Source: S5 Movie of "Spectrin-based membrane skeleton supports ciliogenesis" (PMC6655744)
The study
The authors use genome editing to put human disease-associated mutations into the spectrin genes of the worm Caenorhabditis elegans. Spectrin is a protein of the skeleton under the cell membrane. They then study cell shape, gene expression and sensory cilia.

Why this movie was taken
To view cilia and intraflagellar transport (IFT), the movement of particles along a cilium, in living worms. Three panels show phasmid (tail sensory) cilia: wild type (left), spc-1 mutant (alpha-spectrin, one amino acid changed; middle) and unc-70 mutant (beta-spectrin, nine amino acids deleted; right). The grey signal is the IFT protein CHE-2 (IFT80) tagged with GFP at its own gene. The methods describe live imaging of young adults anaesthetised with levamisole, on a spinning disk confocal microscope. Frames are 200 ms apart, 200 frames, about 40 s in all; playback is 20 frames per second. Scale bar 5 µm. No clock or panel labels are printed.

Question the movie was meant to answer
How do the labelled cilia, and the movement of CHE-2 signal within them, compare between wild-type and spectrin-mutant worms?

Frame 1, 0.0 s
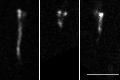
Each phasmid sense organ in the worm's tail houses the cilia of two neurons, PHA and PHB, which extend from their dendrite tips and sample chemicals outside. Cilia make no protein of their own, so IFT trains must carry building material along the axonemal microtubules: in work on worm cilia, kinesin-II and OSM-3 drive trains outward and dynein returns them. CHE-2 (IFT80) belongs to the IFT-B complex of these trains, so its GFP marks both the pool docked at the ciliary base and the particles travelling along the shaft. Spectrin braces the membrane of the neuron, and the movie asks whether altering it changes the cilium or its traffic.

In wild type, CHE-2 lines a continuous shaft of roughly 7.5 µm, with a bright base and a second enrichment toward the distal end. A fainter base beside it shows that the shaft is probably a cilium pair seen overlapping. In the spc-1 mutant, CHE-2 occupies two basal spots and a stub ending within about 2.5 µm. In the unc-70 mutant, it concentrates strongly at one base, with a much fainter one beside it, and runs about 3 µm with a faint trace beyond. The mutant cilia therefore look truncated, although CHE-2 failing to enter a longer axoneme, or a tilted cilium, could look similar. One frame cannot show whether trains move.

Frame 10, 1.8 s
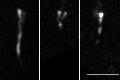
IFT trains are still moving in the unc-70 cilium. CHE-2 spreads along its shaft by 0.4 to 0.6 s, and a faint front then runs ahead, covering nearly 1 µm in about a second before stopping as a dim spot about 4.3 µm from the base. That pace fits kinesin-driven outward transport in other worm cilia. The spot sits a little beyond the faint trace seen at 0.0 s, so this cilium is longer than the 3 µm I first gave it. A brighter patch meanwhile stays near mid-shaft as a gap opens behind it, perhaps a pause or crossing trains.

In wild type, shaft brightness shifts toward the distal segment, consistent with trains arriving there, though overlapping trains blur individual ones.

In the spc-1 mutant, CHE-2 extends from the second base toward the stub, so some probably still leaves the base. The load inside the stub creeps outward, from about 1.7 to 1.9 µm from the base, near 0.2 µm/s, without lengthening it. This supports a short cilium or an early block, though tilt remains possible.

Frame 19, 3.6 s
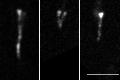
IFT in the unc-70 cilium keeps running but meets a limit at about 4 µm. The mid-shaft CHE-2 patch, which I thought might be paused, creeps outward by nearly 0.5 µm up to 3.2 s, at roughly 0.3 µm/s, slower than typical outward IFT in worm cilia. The dim distal spot meanwhile drifts back toward the base by about as much, perhaps a few particles returning on dynein. New CHE-2 also extends from the base into the gap, and by 3.6 s the patch has broken into a chain of small beads, probably trains separating or turning around.

In the spc-1 mutant, CHE-2 links both bases to the stub in a V, clearest from 2.8 to 3.2 s. This supports paired cilia converging and ending together. The stub dims without lengthening, so its CHE-2 apparently redistributes or returns rather than accumulating.

The wild-type shaft resolves into separate patches below a dimmer stretch near the base, consistent with successive trains, while its distal enrichment persists.

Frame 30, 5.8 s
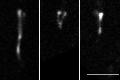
The unc-70 cilium sends another burst of IFT outward. A front runs from the bead chain at about 1.5 µm/s, and by 4.4 s a dim CHE-2 spot sits about 4.3 µm from the base, passing the small load that had been drifting back. The spot holds there until about 5.0 s, then fades to almost nothing by 5.8 s. This supports an end or turnaround near 4 µm, though no return run of this spot can be followed, so dispersal or a loss of focus could also explain the fading. Closer in, CHE-2 regathers into a compact patch that moves outward about 0.5 µm from 5.0 to 5.8 s. That is near 0.6 µm/s, faster than the earlier creep, while the base feeds new signal in behind it.

In the spc-1 mutant, CHE-2 still lines both arms of the V and redistributes among the arms and stub, but never passes 2.5 µm, so the short reach is stable.

In wild type, a gap between trains travels outward from about 1.8 to 2.8 µm by 5.2 s, near 0.6 µm/s, before the proximal shaft evens out. The distal enrichment slides from about 5.5 to 5.9 µm and then stays.

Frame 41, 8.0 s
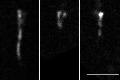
The wild-type cilium shows outward IFT more clearly now, as a gap between trains. A dim stretch opens just beyond the base by 6.8 s and shifts about 1 µm outward by 8.0 s, near 0.7 to 0.8 µm/s, which matches the 0.74 µm/s reported where kinesin-II and OSM-3 work together in worm middle segments (PMC2268012). New CHE-2 leaves the base behind it from 7.6 s. Signal between the mid-shaft patch and the distal enrichment fills in by 6.6 s, and the enrichment then spreads and evens out, probably as arriving trains disperse or return.

In the unc-70 cilium, the outer CHE-2 patch nearly stops at 2.7 µm from 6.0 to 7.2 s, so its earlier run was not sustained. A faint spot escapes ahead of it at 6.8 to 7.0 s and reaches just over 4 µm before dimming, so only a small part of the load goes on. Behind the patch, the base releases more CHE-2, which separates by 8.0 s about 1.5 µm out. Loading therefore continues even though the patch ahead nearly stalls.

In the spc-1 mutant, CHE-2 shifts into one arm and the stub while the other arm fades, still within about 2.5 µm.

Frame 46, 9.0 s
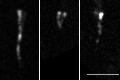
The unc-70 cilium releases its nearly stalled outer patch: CHE-2 lies about 3 µm from the base until 8.2 s, then its front runs a little over 1 µm outward by 9.0 s. Most of that run is over by 8.8 s, so the pace is at least 1.2 µm/s, within the range reported for OSM-3-driven IFT. The train then slows and sits as a compact spot about 4.2 µm out, close to where earlier signal stopped, which strengthens the case for an end or turnaround there. A remnant stays near 2.7 µm, and the following train is still only about 1.9 µm out, moving near 0.5 µm/s, while the base bulges outward. Transport is therefore slow on the inner shaft and fast on the outer stretch.

In wild type, fresh CHE-2 fills the dim stretch beyond the base, while CHE-2 brightens at a fixed point about 3.9 µm out. Trains may be bunching near the middle-to-distal segment transition, though crossing trains or the second cilium of the pair could look similar.

In the spc-1 mutant, the faint arm reappears intermittently, but CHE-2 gains no reach.

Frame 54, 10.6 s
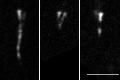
The unc-70 cilium now shows a clear return run. The CHE-2 spot waits about 4.2 µm from the base until 9.8 s and stretches toward the base at 10.0 s. By 10.4 s it lies roughly 0.8 µm closer, and by 10.6 s it has joined the patch behind it. That is about 1.1 µm/s, near dynein-driven IFT in other worm cilia, and faster than the inward drift near 3 s. The spot stays visible through its wait and its return, which strengthens the case for a turnaround near 4 µm over a loss of focus. The patch meanwhile advances from about 1.9 to 2.5 µm at 0.4 to 0.5 µm/s and brightens as the returning load reaches it, while the base extends fresh CHE-2 behind.

In wild type, signal spreads ahead of the mid-shaft bunch and fills the gap there by 9.8 s, but the bunch itself stays at 3.9 µm and only dims a little. A dim stretch reopens beyond the base by 10.6 s.

In the spc-1 mutant, CHE-2 refills the fainter arm by 10.6 s, but its reach stays near 2.5 µm.

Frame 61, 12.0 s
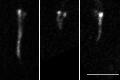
The unc-70 cilium sends its next train out at two speeds. The patch keeps moving outward at 0.3 to 0.4 µm/s, from about 2.7 to 2.8 µm by 11.2 s, close to the pace at which it crossed the inner shaft, so it slows little here. By 11.6 s it stretches outward, and its faint front then runs on at about 1 µm/s, its tip reaching roughly 4 µm by 12.0 s. Much of the bright load does not follow at that brightness. CHE-2 also extends from the base and closes the gap by 11.8 s, so the shaft is now continuous, consistent with stored trains leaving. A second speed-up near 3 µm suggests a fixed change of behaviour there, perhaps where motors hand over or where one cilium of the pair ends, rather than chance.

In wild type, the dim stretch beyond the base fills by 12.0 s and CHE-2 evens out along the shaft, probably as successive trains overlap.

In the spc-1 mutant, a faint patch moves out along the arm from the second base between 10.6 and 11.4 s, near 0.6 µm/s. That arm then begins to dim, with reach still within 2.5 µm.

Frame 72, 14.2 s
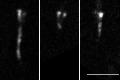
The unc-70 cilium completes another full round trip. The front that ran out at 12.0 s detaches by 12.4 s and holds as a spot about 4.2 µm out until 13.4 s. It then runs back at about 1.2 µm/s, lies near 3.5 µm at 14.0 s and rejoins the held signal by about 14.2 s. This is a second clear return at dynein-like speed from the same point, so a real turnaround there is likely. New load meanwhile leaves the base and reaches about 1.7 µm.

Wild-type IFT moves as a coherent outward wave. A mid-shaft CHE-2 peak advances about 0.6 to 0.7 µm from 13.2 to 14.2 s, and the dim stretch behind it moves outward at 0.6 to 0.7 µm/s, close to the 0.74 µm/s reported for kinesin-II and OSM-3 together (PMC2268012). CHE-2 entering from the base extends about 1 µm into the shaft behind. Dim stretches have now opened here repeatedly, a few seconds apart, so the base probably releases trains in bursts.

In the spc-1 mutant, a CHE-2 patch crosses from about 1 µm into the stub at near 0.6 µm/s from 12.0 to 14.2 s while the second arm fades. This is a single outward run ending at the same 2.5 µm limit.

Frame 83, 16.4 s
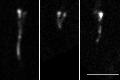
The unc-70 cilium again holds most of a train back and lets part of it run. The returned load merges into the CHE-2 patch, which is compact by 14.6 s. The patch stays about 2 to 3 µm from the base until 15.0 s, then a faint front runs roughly 1 µm by about 16.0 s, faster than 1 µm/s. By 16.4 s this material has gathered into a spot about 4.1 µm out, while the remaining patch hardly moves. Another partial release to the same end strengthens the case for a fixed boundary near 2.7 µm and a terminus.

The wild-type outward wave can be followed to about 4.5 µm by 14.4 s and is then lost among the distal signal. A compact peak relights behind it at 3.9 µm, where one stood before, while CHE-2 from the base fills the gap by 15.6 s and the distal enrichment lengthens. In phasmid cilia the proximal segment has been taken as the first 3.5 µm and the distal segment as beyond about 4 µm (PMC5331336), so the unc-70 cilium may lack a distal segment, but this is a guess.

In the spc-1 mutant, CHE-2 relights both arms without extending past 2.5 µm.

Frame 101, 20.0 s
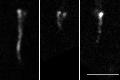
The wild-type distal segment now changes its load while the base keeps supplying trains. CHE-2 concentrates about 6 µm from the base at 17.0 to 18.2 s, spreads by 18.8 s, then peaks near 5.6 µm by 19.4 s as the outer shaft dims. Probably more trains are returning than arriving, though dispersal would look similar. A train and the gap behind it cross the middle segment from about 2.1 to 3.6 µm between 17 and 19 s, at 0.7 µm/s. The focus at 3.9 µm dims but keeps its place while trains approach it, so it is a fixed feature more than a stopped train.

In the unc-70 cilium, CHE-2 bridges the held patch and terminal spot at 17.6 to 18.2 s, then both dim. Signal stays at the terminus far longer than before, probably because several small loads arrive in turn. A focus persists near 2.7 to 2.8 µm, where earlier patches slowed. By 20.0 s new CHE-2 fills the gap behind it as the basal pool compacts, and nothing passes about 4.3 µm.

In the spc-1 mutant, CHE-2 gathers in the stub at 18.2 s, then spreads back along one arm without a lasting gain in reach.

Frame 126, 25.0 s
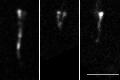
The unc-70 cilium empties its tip and then sends almost a whole train there. The terminal CHE-2 spot fades by 21.6 s, leaving the shaft lit only to about 3 µm, while the basal pool elongates into the proximal shaft through 22.4 s, consistent with loading. A patch crosses the inner shaft at about 0.6 µm/s and stands near 2.7 µm by 23.4 s. From 23.8 s most of it runs on rather than holding, at about 0.8 µm/s, and it sits just over 4 µm out at 25.0 s, leaving little near 2.7 µm. The boundary therefore does not always keep the load, which argues against a complete block there, while another arrival at the same end argues for a real terminus.

Wild-type CHE-2 condenses near 3.8 and 5.5 µm from the base, at 20.8 s and again from 23.4 to 25.0 s, as the outermost shaft dims. Outward traffic continues meanwhile: a train moves from about 2.0 to 3.6 µm between 21 and 23 s, near 0.8 µm/s. A dim proximal gap fills by 22.4 s and reopens by 25.0 s, consistent with release in bursts.

In the spc-1 mutant, CHE-2 condenses in the stub at 23.4 s, then relights both arms without gaining reach.

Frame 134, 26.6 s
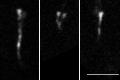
The unc-70 cilium sends its tip load back while another train moves outward to meet it. The terminal CHE-2 spot sits about 4.1 µm from the base until about 25.4 s, then runs inward at about 1 µm/s, lying near 3.5 µm at 26.0 s. By 26.4 s only a faint tail remains beyond the outgoing patch. This is another dynein-like return at much the same speed as those near 10 and 14 s, again after a wait at the tip, although part of the fading signal could be dispersing. The patch advances from about 2.1 to 2.5 µm between 25.6 and 26.6 s, near 0.4 µm/s. The base feeds a tapering stream behind it.

In wild type, the distal CHE-2 peak broadens outward at 25.6 to 25.8 s, then tightens again near 5.2 µm, while the mid-shaft breaks into beads and the proximal gap partly fills, consistent with overlapping trains. The outermost shaft stays dim, so few trains occupy it now.

In the spc-1 mutant, the arm from the second base fades by 25.6 s while the other arm carries CHE-2 outward at about 0.3 µm/s toward a loaded stub, still within about 2.5 µm.

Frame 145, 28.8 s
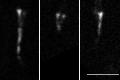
The wild-type cilium sends its distal load outward again. The CHE-2 peak shifts from about 5.2 to 5.9 µm from the base over the interval, most quickly around 27 s and averaging only about 0.3 µm/s, so the peak is probably several trains rather than one. Ahead of it a gap runs to about 7 µm near 0.7 µm/s, showing that transport still reaches the tip region. CHE-2 behind it brightens at the fixed point near 3.9 µm at 27.4 to 28.0 s, before spreading by 28.8 s and leaving a proximal gap. The fainter second base sends an arm that joins the shaft about 1.5 µm out, clearest at 27.6 and 28.4 s, so beyond there both cilia of the pair overlap and some apparent bunching may come from trains in both.

In the unc-70 cilium, the patch that was moving outward stops near 2.5 µm. Only faint CHE-2 passes it, reaching 4.1 µm by 28.0 s, again the suspected end, while a new train leaves the base at about 0.5 µm/s and fills the gap behind.

In the spc-1 mutant, CHE-2 relights the second arm, then gathers in the stub by 28.4 to 28.8 s, still within 2.5 µm.

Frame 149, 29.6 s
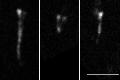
The unc-70 cilium again splits its cargo at the suspected slow zone. A train from the base closes on the held CHE-2 patch, opening a gap behind it by 29.4 s, but the outer edge holds about 2.9 µm out. A faint spot escapes ahead of it and runs from about 3.5 to 4.1 µm between 29.2 and 29.8 s. That is about 1 µm/s or faster, a pace that suggests OSM-3, though so dim a spot gives only a rough speed. It again reaches no further than the suspected terminus, so the hold affects most of the load but not all of it.

The wild-type cilium fills its proximal gap by 29.2 s while its separate distal patches blend, probably as outgoing and returning trains overlap, perhaps in both paired cilia.

In the spc-1 mutant, CHE-2 brightens in the stub as the arms and both bases dim. Bases and stub shift together by about 0.3 µm at the same moment, so this is tissue or stage movement, and a change of focus could explain the dimming and some of the stub's gain. Reach stays within 2.5 µm.

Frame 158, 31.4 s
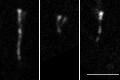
The wild-type cilium again sends out a distinct train. A gap opens just beyond the base by 30.0 s, and by 30.4 s CHE-2 ahead of it has formed two beads, about 2.4 and 3.8 µm out. The nearer bead advances to about 3.0 µm by 31.2 s, near 0.7 µm/s, the pace expected where both kinesins pull, while new CHE-2 from the base fills the gap. The farther bead keeps its place and then fades, as a fixed feature such as a bend or the overlap of the paired cilia would, although slowed trains there remain possible.

The unc-70 cilium holds most of its patch near 2.6 µm while a thin stream escapes from it, reaching almost 4 µm by 30.4 s. That stream breaks away by 31.2 s and gathers near 4 µm, a further hold and partial release, as the base stretches outward with new load.

In the spc-1 mutant, the compact stub load dims and smears slightly back toward the base from 30.6 s, consistent with return or dispersal. The second base extends toward the stub by 31.4 s, without added reach.

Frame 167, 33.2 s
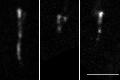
The wild-type cilium carries its bright train as far as the standing mid-shaft focus. The bead about 3 µm from the base stretches outward at 31.6 s, and its leading part reaches roughly 3.7 µm by 32.0 s, near 0.8 µm/s. CHE-2 stays somewhat brighter there through 33.2 s, while the gap behind crosses the same point without an obvious stop, so trains probably pass it. A separate patch persists near 5.8 µm. A dim stretch reopens beyond the loaded base, consistent with release in bursts.

In the unc-70 cilium, the escaped load reaches no further than about 4.1 µm. It remains a distinct spot until 32.0 s, dims, and by 33.2 s its remnant has begun to move inward, the likely start of a return. The held patch stays near 2.7 µm as CHE-2 spreads from the base to about 1.6 µm, so loading continues behind the slow zone.

In the spc-1 mutant, a faint patch leaves one base from about 32.2 s and moves outward near 0.5 µm/s, while signal in the stub lies nearer the base than before. Both bases and stub begin to drift back from their earlier displacement, and the cilium gains no reach.

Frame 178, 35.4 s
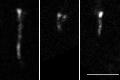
The unc-70 cilium clears its tip while the base refills everything behind it. The remnant of the terminal CHE-2 moves inward to about 3.5 µm by 33.6 s, near 0.8 µm/s, and is gone by 34.0 s, so it probably returned on dynein and merged with the held patch. CHE-2 fills the shaft between base and patch over the same interval, leaving a cilium lit only to about 3 µm. The outer bead holds near 2.7 µm through 35.0 s, at the suspected slow zone. By 35.4 s the basal pool has compacted, consistent with unloading, and a faint edge begins to pass the hold.

In the wild-type cilium, the mid-shaft focus dims to its lowest by 34.4 s, and the distal peak settles nearer 5.5 µm without a change in overall reach. The shaft behind becomes more even, as overlapping trains would produce.

In the spc-1 mutant, the patch that left one base continues outward from about 0.8 to 1.6 µm by 35.2 s, near 0.5 µm/s, linking base and stub, so a single train can be followed here. The reach stays within about 2.5 µm.

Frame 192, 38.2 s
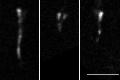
The unc-70 cilium completes another partial release: a faint CHE-2 front passes the hold and reaches about 4 µm by 36.0 s, faster than 1 µm/s. It thins to a tail and separates by 36.8 s as a spot about 4.1 µm out. The main patch stays at 2.4 to 2.8 µm and compacts to a bead by 38.2 s, so the slow zone again keeps most of the load. The base then stretches outward, probably loading the next train.

The wild-type cilium clears its proximal shaft as CHE-2 moves outward and the standing focus near 3.9 µm brightens again by 36.8 to 38.2 s. A new train extends from the base, from about 1.0 to 1.5 µm between 37.4 and 38.2 s, near 0.7 µm/s, the pace of both kinesins together. The distal peak shifts from about 5.6 to 6.2 µm without extending overall reach.

In the spc-1 mutant, both bases send CHE-2 into their arms by 38.2 s while the stub thins, without a clear gain in reach.

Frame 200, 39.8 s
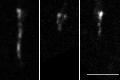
The movie ends with IFT still running in all three genotypes; what differs is how far CHE-2 travels. In the unc-70 cilium, the terminal spot about 4 µm from the base stays faintly linked to the held load until 39.2 s and is gone by 39.6 s, by return or dispersal. CHE-2 from the base fills the gap by 38.8 s, and the held bead dims near 2.8 µm, again without extending the reach.

The wild-type distal peak moves back from about 6.3 to 5.8 µm, probably as returning trains outweigh arrivals. By 39.6 s it is separate from the mid-shaft patch near 3.9 µm, while the proximal shaft dims again.

In the spc-1 mutant, the stub condenses at 38.8 s and then CHE-2 lines one arm, still within 2.5 µm.

Forty seconds of stable limits favour shortened mutant cilia with working motors over a general IFT failure, but one example per genotype and possible tilt leave this provisional.

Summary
Worm sensory cilia depend on IFT: trains containing CHE-2 load at the ciliary base, kinesins carry them outward and dynein returns them. All three panels kept this traffic going for 40 s, but within different limits.

Wild-type CHE-2 lined a shaft of about 7.5 µm, with a constant faint trace to about 8.3 µm past a bend. Trains and gaps moved outward at roughly 0.6 to 0.8 µm/s (2.4–5.2, 6.8–8.0, 21–23, 30–31.4 s), near the 0.74 µm/s reported for kinesin-II and OSM-3 together (PMC2268012). A focus stood at 3.9 µm through most of the movie.

The unc-70 cilium kept a bright basal pool. Trains crossed its inner shaft at 0.4 to 0.6 µm/s, and most load usually slowed or held near 2.5–2.9 µm while fainter fronts ran on at about 1 µm/s or faster to 4.2 µm (8.2–9.0, 11.6–12.4, 35.2–36.0 s). Once nearly a whole train ran through (23.8–25.0 s). Clear returns at about 1 µm/s followed waits at the tip (9.8–10.6, 13.4–14.2, 25.4–26.4 s).

In the spc-1 mutant, CHE-2 moved among two bases, two arms and a stub, with a stable reach near 2.5 µm. A few outward runs could be followed at about 0.5 to 0.6 µm/s (12.0–14.2, 33.4–35.2 s); no return was clear. Overlapping paired cilia make train identities provisional.

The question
CHE-2 reaches about 7.5 µm in wild type, 4.2 µm in unc-70 and 2.5 µm in spc-1. The frames at 0.0, 9.0, 20.0, 29.6 and 39.8 s show these limits persisting. Both mutant cilia therefore look truncated. Repeated turnarounds at one point make a true end likely in unc-70. Its motors work in both directions, and spc-1 still sends trains outward.

The movie answers the question partly. The difference in reach is clear for these examples. Inner-shaft transport looks somewhat slower in both mutants than in wild type, but tilt, short tracks and one example per genotype leave this open, as does a marker for IFT rather than the axoneme. Train frequency is not settled.

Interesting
1. Most unc-70 load slows near 2.7 µm, where the signal path bends, and only part continues, faster. This could be a motor handover or a damaged track. Alternatively, one cilium of the pair may end there and the other at 4.2 µm; a second, fainter base is visible. The change of pace is fairly certain, its cause is not. Labelling PHA or PHB alone, with a tubulin marker and electron microscopy, would separate these.

2. The unc-70 tip load often waits about a second before returning, whereas most single dynein turns at wild-type phasmid tips took under 0.6 s (PMC5331336). Turnaround may be slower in the mutant, but CHE-2 trains and single motors need not behave alike, and wild-type turns cannot be seen here. Imaging dynein and CHE-2 together at both tips would test it.

3. The wild-type focus near 3.9 µm keeps its place while trains and gaps pass. It may mark the middle-to-distal boundary, the overlap of the paired cilia or only a bend. The unc-70 end lies at a similar distance, so the mutant may lack a distal segment. Confidence is low. Imaging OSM-3 and kinesin-II, with electron microscopy of doublets and singlets, would test it.

